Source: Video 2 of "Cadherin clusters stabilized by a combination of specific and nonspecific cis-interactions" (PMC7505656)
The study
The authors tether E-cadherin extracellular domains to fluid supported lipid bilayers and use single-molecule FRET, tracking and simulations to study lateral (cis) interactions between them. There are no cells and no opposing membrane.

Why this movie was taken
It is a raw segment of the high-coverage mutant condition (about 1,300 E-cad/µm²), one of several conditions compared. The mutant, L175D, cannot bind through the known cis-interface. According to the methods, the sample combines a trace of Alexa 555-labelled wild-type E-cadherin (donor, about 0.003/µm²), Alexa 647-labelled mutant (acceptor) and unlabelled, invisible mutant. Prism-based TIRF with 532 nm light excites the donor; both channels are recorded at once. Left panel: donor emission. Right panel: acceptor emission, used to report energy transfer from a nearby donor. Greyscale. Acquisition time was 50 ms per frame; the file repeats frames and its playback speed relative to real time is not stated. Scale bar 10 µm.

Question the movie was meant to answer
How do single labelled E-cadherin molecules move on the bilayer, and is there donor or acceptor signal that would indicate association, when the specific cis-interface is disabled?

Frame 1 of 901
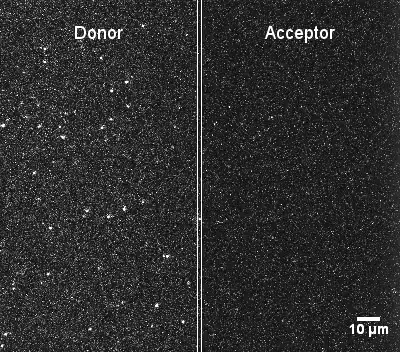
E-cadherin extracellular domains are anchored to a fluid supported bilayer, so each protein should diffuse laterally with the lipids, as it would in a cell membrane. In cells, cadherins bind partners across the junction (trans) and neighbours on the same membrane (cis). With no opposing membrane, junction-like trans adhesion is absent and lateral encounters can be studied alone. The known cis contact joins EC1 of one molecule to EC2 of the next; L175D disables it, so the experiment asks whether weaker, nonspecific contacts still slow or gather the proteins when they are crowded.

The trace wild-type donors are now scattered as roughly thirty distinct spots, about what 0.003/µm² predicts for this field. They are sparse enough to follow individually, and most are probably single proteins, although a spot cannot reveal unlabelled partners. At 1,300/µm², the mostly invisible molecules sit on average about 28 nm apart, so the seemingly empty membrane is densely populated.

The acceptor channel shows no convincing spots above the noise, so there is no clear energy transfer at this instant. That does not exclude association: FRET needs an acceptor within roughly 10 nm, and unlabelled partners give none. Mobility cannot be judged from one frame.

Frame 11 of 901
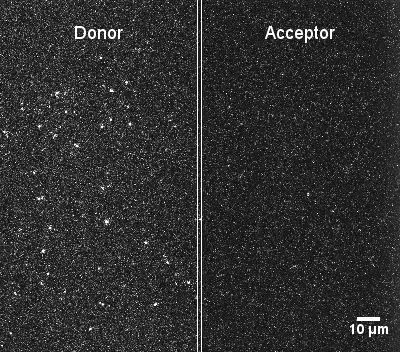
The tethered E-cadherins now separate into at least two kinds of mobility. Ten or more wild-type donors, including a loose group in the upper part of the field, stay within a fraction of a micrometre, while many others vanish or appear at new sites micrometres away. Some of the new donors look smeared, as expected if a molecule travels appreciably within one 50 ms exposure. The fast ones are probably single proteins carried by the fluid lipids; because of their speed I cannot link them confidently between frames.

The near-stationary donors could be held in clusters with unlabelled mutants through nonspecific cis contacts, since a cluster with several lipid anchors feels more drag. Pinning at bilayer defects or on the support would look the same. Losses may be bleaching or movement out of view.

One faint acceptor spot stands out. It has been at this fixed place from the start, and no donor lies at the matching position, so it is more likely a directly excited acceptor on an immobile mutant than energy transfer.

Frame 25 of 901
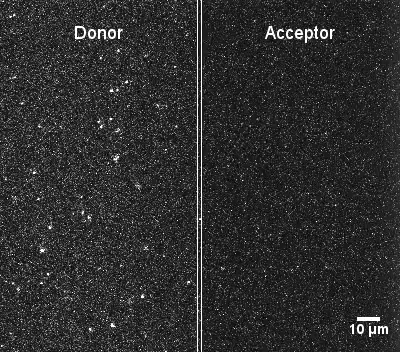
The membrane still holds two populations, and some slow donors prove able to leave theirs. About a dozen wild-type donors, many in the upper part of the field, keep their positions throughout, while the others keep changing places, some smeared within a single exposure.

One bright donor in the middle of the field stays put at first, then a similar spot appears about 2 µm away, and then neither remains. If this is the same molecule, whatever held it let go, as expected if weak nonspecific cis contacts with the invisible mutant break and reform. A passing second donor, plus bleaching of the first, would look identical. Another steady donor in the upper group disappears without a visible departure, which fits bleaching or release.

The lone acceptor spot from the last note is hard to see in single views but still holds its place, again with no donor at the matching position. An immobile acceptor without a donor reports no energy transfer. Contacts with unlabelled mutant would be silent, and pinning remains possible.

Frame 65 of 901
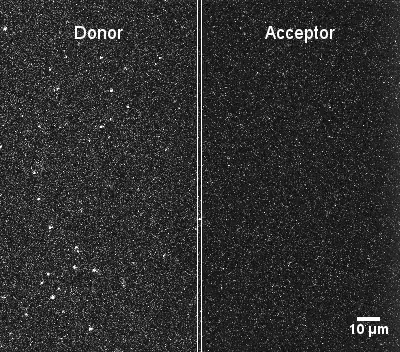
The mobile wild-type E-cadherin keeps turning over while a set of donors stays arrested, and some arrests now look temporary. In the lower membrane, two bright, compact donors appear at new sites, each holds its position for a few views, then the site empties. A slow donor near the lower edge also shifts by about 4 µm, then is lost. A mobile protein caught briefly by the invisible mutant, then released, would behave this way, and nonspecific cis contacts could provide that weak hold. Bleaching, brief sticking to the support or a different molecule passing remain alternatives.

One arrest is firmer: a donor arrives in the upper-left membrane near the middle of the interval and is still in place at its end.

About eleven other donors have not moved detectably since the previous frame. A freely floating cluster, even a draggy one, should wander, so these fixed molecules now look more like pinned protein than cis clusters. This weakens my earlier cluster reading for them.

No acceptor spot is visible by eye beside the arrested donors, so for now energy transfer does not show what holds them.

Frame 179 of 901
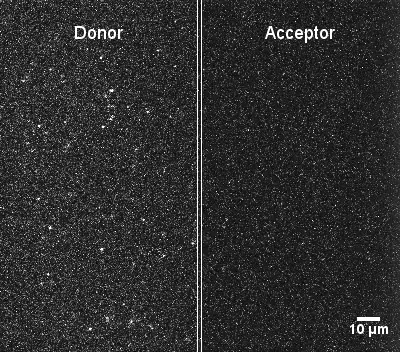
The mobile wild-type E-cadherin keeps exchanging across the fluid membrane, while a fixed minority survives nearly intact. The bright donors in the lower membrane have left their earlier sites, and others take their place. Contacts shorter than the gaps between views would be missed.

Ten or more donors remain where they were, including several in the upper group and a close pair in the lower membrane, although a few earlier ones are gone. Their survival under the same illumination makes bleaching alone an unlikely cause of the rapid turnover elsewhere; diffusion probably dominates. Such long immobility further favours pinning at defects or the support over drifting cis clusters.

The acceptor channel carries a weak image of donors, about a tenth of their brightness, as spectral leakage would, and its constant offset registers the two channels. At the matching place, the donor that settled in the upper-left membrane has an acceptor signal several times stronger than that leakage, which appeared when the donor did. This is a candidate for energy transfer to a labelled mutant held within nanometres, although a contaminant emitting in both channels would look similar.

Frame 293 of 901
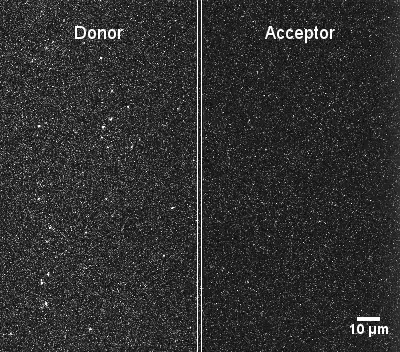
The fixed wild-type E-cadherin outlasts another round of exchange by the mobile pool. More than a dozen donors hold their sites through nearly every view, among them the upper group and the close pair in the lower membrane. One donor to the side of the upper group holds for most of the interval and is then lost without a visible departure, so bleaching or release is possible. Such shared, lasting immobility still looks more like pinning than drifting cis clusters.

Elsewhere the bright donors change sites at every view. Near the lower edge, a donor holds across several views, then a similar spot lies 2–3 µm away. If it is one molecule, a temporary hold, perhaps by invisible mutant, was released; a replacement molecule would look the same.

The upper-left donor goes dark briefly and returns to its site, and its acceptor signal goes dark and returns with it. An independently excited acceptor would not follow the donor, so this supports energy transfer or one two-colour emitter. Separately, a faint acceptor spot wanders over several micrometres in the lower membrane with almost no donor signal, either a directly excited mutant moving slowly or a pair with very efficient transfer.

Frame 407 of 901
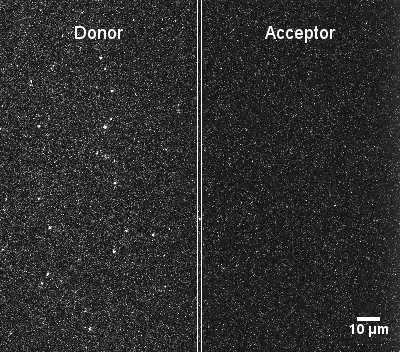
A wild-type donor newly arrests among the otherwise exchanging E-cadherin. Its site in the middle of the field is empty at first, then it appears and stays fixed through the last three views while other donors change places around it. A mobile molecule was probably caught, either by nonspecific contacts with invisible mutant or by a sticky spot on the support. It does not drift, which favours a fixed anchor or an immobile cluster over a freely diffusing one.

The older fixed set mostly survives, including the close lower pair, though one donor in the upper group is lost early, by bleaching or release. Another upper donor creeps by about 0.7 µm from its earlier site while its neighbours stay put. Slow movement of a heavily dragged complex or a yielding anchor would do this.

The acceptor shows no lasting match to the newly arrested donor, so its partner, if any, is unlabelled or absent. The upper-left donor keeps its acceptor signal throughout.

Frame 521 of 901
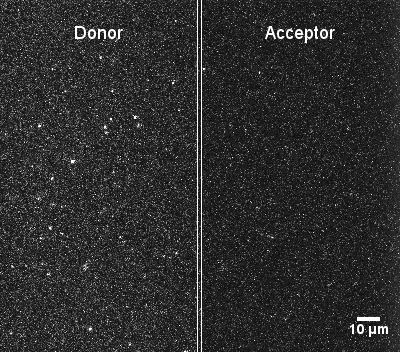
The wild-type E-cadherin keeps its mobile and fixed pools, and a second candidate for energy transfer appears. In the lower membrane, faint acceptor signal recurs at one place in several views, including now, and a dim, flickering donor sits at the matching place once the constant offset between the channels is allowed for. The acceptor is brighter when the donor is lit, and it is about a third of the donor's brightness, well above leakage from ordinary donors. A mutant held close to a donor could dim it and glow this way; a two-colour contaminant is the main alternative.

The newly arrested mid-field donor from my last note is gone by the next view, fitting release or bleaching. The upper donor that had crept now stays at its displaced position, so the shift was real movement rather than a passing second molecule. About ten other donors remain fixed.

Several mobile donors gather within micrometres mid-interval, then disperse. That is too far apart for binding, and probably chance.

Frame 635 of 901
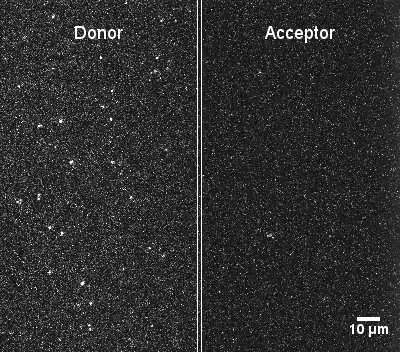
One long-held wild-type E-cadherin in the upper group lets go. Early in the interval it leaves the site it had kept since the first frame, travels up to about 8 µm past a neighbour that never moves, then lingers among the upper donors, shifting by a few micrometres. It can be followed in almost every view, so whatever held it was reversible, and it now moves slowly instead of joining the fast pool. Added drag from nonspecific contacts with invisible mutant is one explanation.

The brightest donor left of mid-field stays put at first, disappears for two views, then returns within about 0.5 µm. The same pinned dye blinking dark would do this, and so would a sticky site catching another molecule. Most other fixed donors stay while the rest exchange.

The lower acceptor signal and its dim donor flicker together (correlation about 0.7). Transfer that is only partial predicts this, because a dark donor cannot excite its acceptor. The upper-left donor dims somewhat while its acceptor does not, as a rise in transfer efficiency would produce. Both sites are immobile, so neither shows binding between freely diffusing proteins.

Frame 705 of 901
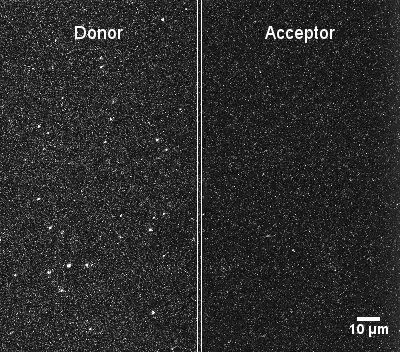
Some wild-type E-cadherin now moves in a way that pinning alone does not easily explain. The donor that let go in the upper group is present throughout, wandering slowly by a few micrometres beside its fixed neighbour. A bright donor low in the field lingers for most of the interval but shifts by about 1.3 µm, while two nearby fixed donors stay put; then it is gone. A slowly diffusing complex with invisible mutant, held by nonspecific cis contacts, could do this, though successive molecules remain possible. Two other donors arrest near fixed donors in the upper group. One is gone again after about three views, consistent with temporary capture.

The lower acceptor signal and its donor fade together in the middle of the interval, then return together. Shared blinking fits partial transfer, since a dark donor cannot excite its acceptor, and makes an independently excited acceptor less likely. Simple leakage is disfavoured because brighter donors give much weaker acceptor signals. One emitter shining in both channels is still possible.

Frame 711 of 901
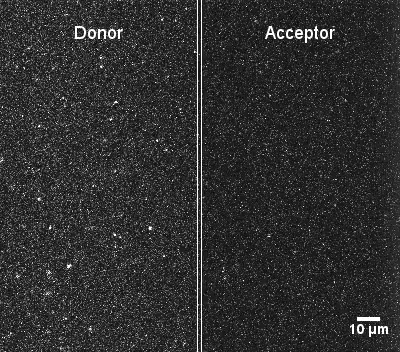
The mobile wild-type E-cadherin turns over again while the fixed pool holds. Two bright donors in the lower membrane, one beside a recently arrested bright donor and one toward the lower edge, are gone by the next view, with no sign of capture. Ten or more others, including the close upper pair, stay put. One fixed donor disappears for a view and returns to its site, fitting blinking of a pinned dye better than release.

Near the lower-left edge, a donor shifts by about 3 µm, then moves back by 2 µm, then barely moves. Acceptor signal lies at its matching place, about a third of the donor's brightness and well above leakage. Over so few views that is only suggestive, but it is what a slowly diffusing complex of wild type with a labelled mutant, held by weak nonspecific contacts, would give.

The lower fixed acceptor signal recurs in every view. Its donor is bright with it in most, and sinks toward the noise only in the last view, where more efficient transfer or chance could explain the difference.

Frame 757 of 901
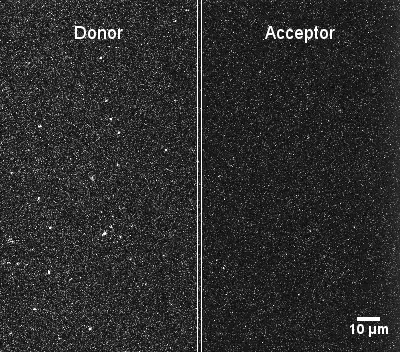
Two wild-type donors behave like slow complexes while parts of the held pool let go. In the upper group a donor is present in every view but wanders in steps of up to about 3 µm, ending roughly 4 µm away, while its neighbour never moves. Near the lower-left edge another keeps moving, by several micrometres overall. Only the lower-left one carries acceptor signal, about a quarter of its own brightness; the upper one shows no more than leakage. The lower-left donor is therefore the better candidate for wild type held to a labelled mutant by nonspecific cis contacts.

The bright lower donor that had arrested shortly before dims, then vanishes for good, so its hold was brief. One member of the close upper pair also goes, fitting bleaching or release. Another bright one disappears, returns to its site for a time and is dark again, as a blinking pinned dye would be. One newcomer holds its place for two views, then leaves, a possible brief capture.

The recurring lower acceptor signal still rises and falls with the dim donor at its matching place, so partial transfer at that fixed site remains plausible.

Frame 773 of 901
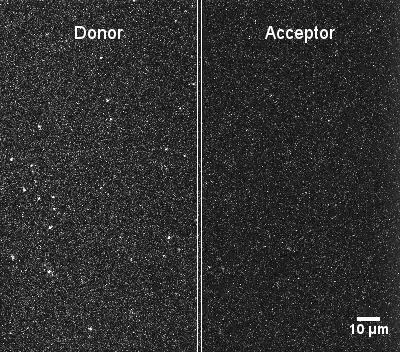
The slow wild-type E-cadherin near the lower-left edge goes on moving in a way that fits a dragged complex. It is present in the last four views and shifts by about 3 µm overall, in steps below roughly 2 µm, while nearby donors stay fixed. Its acceptor signal is weaker than before but still above leakage, so a labelled mutant may be travelling with it.

The wandering upper donor remains, close to where it was and moving little in this short interval. More than ten donors stay fixed. A mobile donor passes within about 3 µm of a fixed one near the right edge, lies farther off next, then is gone, showing no capture. Another, in the lower right, holds through the last two views while others change, a possible new arrest.

The upper-left donor and its acceptor signal have both gone by the end, within a few views of each other, as loss or bleaching of a donor that was driving its acceptor would produce. At the lower fixed site, donor and acceptor light up together briefly in mid-interval and fade again.

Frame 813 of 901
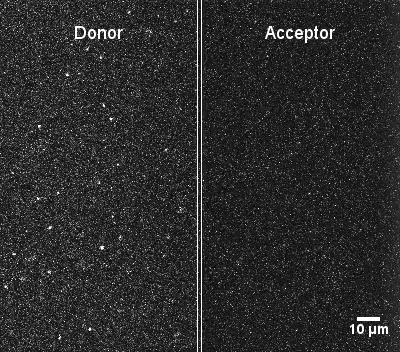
Two slow wild-type E-cadherins now contrast with each other. The one in the upper group is present in every view, wandering in steps up to about 3 µm, yet stays in the same neighbourhood while the donor beside it never moves, and it shows no acceptor signal beyond leakage. A local trap could confine it, or unlabelled mutant could drag it. The one near the lower-left edge travels several micrometres farther into the field, and acceptor signal follows it, about a third of its brightness. Signal moving with the donor cannot come from a fixed acceptor, so a bound labelled mutant is the likeliest source, short of a two-colour contaminant.

Other molecules arrest for different times. Near the lower-left edge a newcomer appears and holds through six views, with no comparable acceptor signal, more like pinning. In the lower right the recent arrest fades after a few views, and two further donors hold for two or three views and then go, consistent with brief capture, release or bleaching. Elsewhere bright donors exchange freely, one passing about 2.5 µm from a fixed donor without staying.

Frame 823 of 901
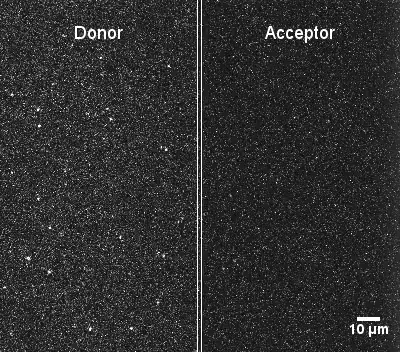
The wandering wild-type E-cadherin in the upper group keeps moving slowly, present in every view, in steps of roughly 1.5 µm or less and about 2 µm overall, while its neighbour stays fixed. This fits extra drag or a local trap rather than pinning.

Other holds end. The brightest lower donor and a dimmer mid-field one stay in place for a few views, then both sites are empty, without a traceable departure, so release, bleaching or blinking would fit. Two lower-right donors keep their sites through the last two views and may be new arrests. A lower-left donor, smeared at first, becomes compact about 1.3 µm away; it is the slow mover from the last note in a quieter moment rather than a new capture. Its acceptor signal remains above leakage, as expected if a labelled mutant is still attached. The earlier lower-left edge arrest still holds its place.

More than ten older donors remain fixed. None of the brief holds that ended here can be assigned to cis binding.

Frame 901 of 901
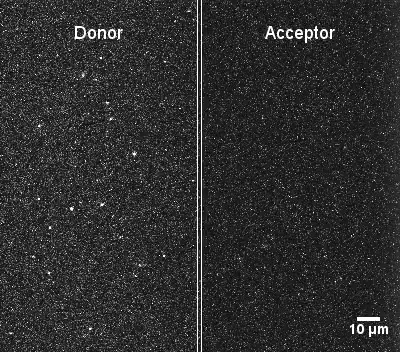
The E-cadherin layer ends much as it began: mobile wild-type donors exchange around ten or more fixed ones, with holds of different lengths between. One donor stays put for two views in the left upper membrane, then leaves or fades. The lower-left edge arrest shifts by about 1 µm and is then lost, so even a long hold can end. Two donors come within about 3–5 µm of fixed ones and are gone by the next view, showing no capture.

The wandering upper donor stays visible throughout, yet keeps returning to the same few micrometres, with no acceptor signal beyond leakage. This favours confinement, perhaps in a local trap, over a freely diffusing dragged complex.

The slow lower-left donor also survives to the end, roaming over about 7 µm with acceptor signal about 0.4 of its brightness moving beside it. It is the strongest candidate here for wild type and mutant travelling together although the specific cis interface is disabled. One such molecule does not establish nonspecific cis binding: a two-colour contaminant is not excluded, and the mobile majority shows no such signal. That needs quantitative tracking and FRET comparison across conditions.

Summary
E-cadherin extracellular domains are anchored to a fluid bilayer, so they diffuse with the lipids. Rare labelled wild-type donors move among far more numerous, mostly invisible L175D mutants, about 28 nm apart on average. Playback speed is not stated, so I give frame numbers.

About thirty donors are visible at frame 1. By frame 11 they show at least two behaviours: a mobile majority that keeps exchanging, sometimes smeared within one exposure, and ten or more that stay fixed. About ten sites stay occupied, most almost without a break, from frame 1 to 901; others are lost through bleaching, blinking or release.

Between these extremes, some donors stop for a while and then go (one arrests at frames 359–407). Two move slowly. An upper donor sits at one site, creeping less than 2 µm, until about frame 525, then leaves, travels about 8 µm and wanders within roughly 6 µm until the end. A lower-left donor roams more widely, followed from about frame 707 to 901. I see no progressive gathering into clusters.

The acceptor channel shows weak leakage, about a tenth of a donor's brightness, at a constant offset that registers the channels. Three donors exceed this several-fold: a fixed upper-left one (about frames 45–755), a fixed, flickering lower one (clearest at 443–767), and the slow lower-left one.

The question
On motion, the movie shows mixed mobility with the specific cis interface disabled: rapid exchange, long immobility, intermediate holds and slow movement (compare frames 1, 179, 635 and 901). It does not show what causes the holds, since nonspecific cis contacts, sticky bilayer sites, blinking and successive molecules can look alike. The fixed pool is not a simple effect of crowding: in the paper's other movies, including high-coverage wild type, at most about 9% of spots lie where a spot lay 400 file frames earlier, against 29% here.

On association, most donors show only leakage. The three exceptions are plausible energy transfer, because their acceptor signals blink, arrive or travel with the donor. They are too few to establish nonspecific cis binding, and a two-colour contaminant could mimic them. Missing signal does not exclude binding, because unlabelled mutant gives none. Deciding needs the tracking statistics and comparison with the other conditions.

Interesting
1. Several donors keep the same positions from frame 1 to 901. They are probably pinned at bilayer defects or the support, and would inflate any estimate of clustering. I am sure of the immobility, moderately sure of pinning. Test: image labelled lipids at the same sites, photobleach and watch for recovery, and repeat at very low E-cadherin coverage.

2. Of the two slow donors, the lower-left one carries acceptor signal (0.2–0.4 of its brightness, frames 707–901) and roams, while the upper one carries none beyond leakage and stays confined. The first may be a wild-type–mutant complex, the second a molecule in a local trap. Confidence is moderate for the contrast, low to moderate for the causes. Test: bleach the acceptor and look for donor recovery, and map confinement across mutant coverages.

3. A faint acceptor spot wanders slowly through the lower membrane for the whole movie with almost no donor signal. It could be a directly excited labelled mutant moving slowly, or a pair with very efficient transfer. Confidence is low. Test: alternate donor and acceptor excitation, and image an acceptor-only sample.

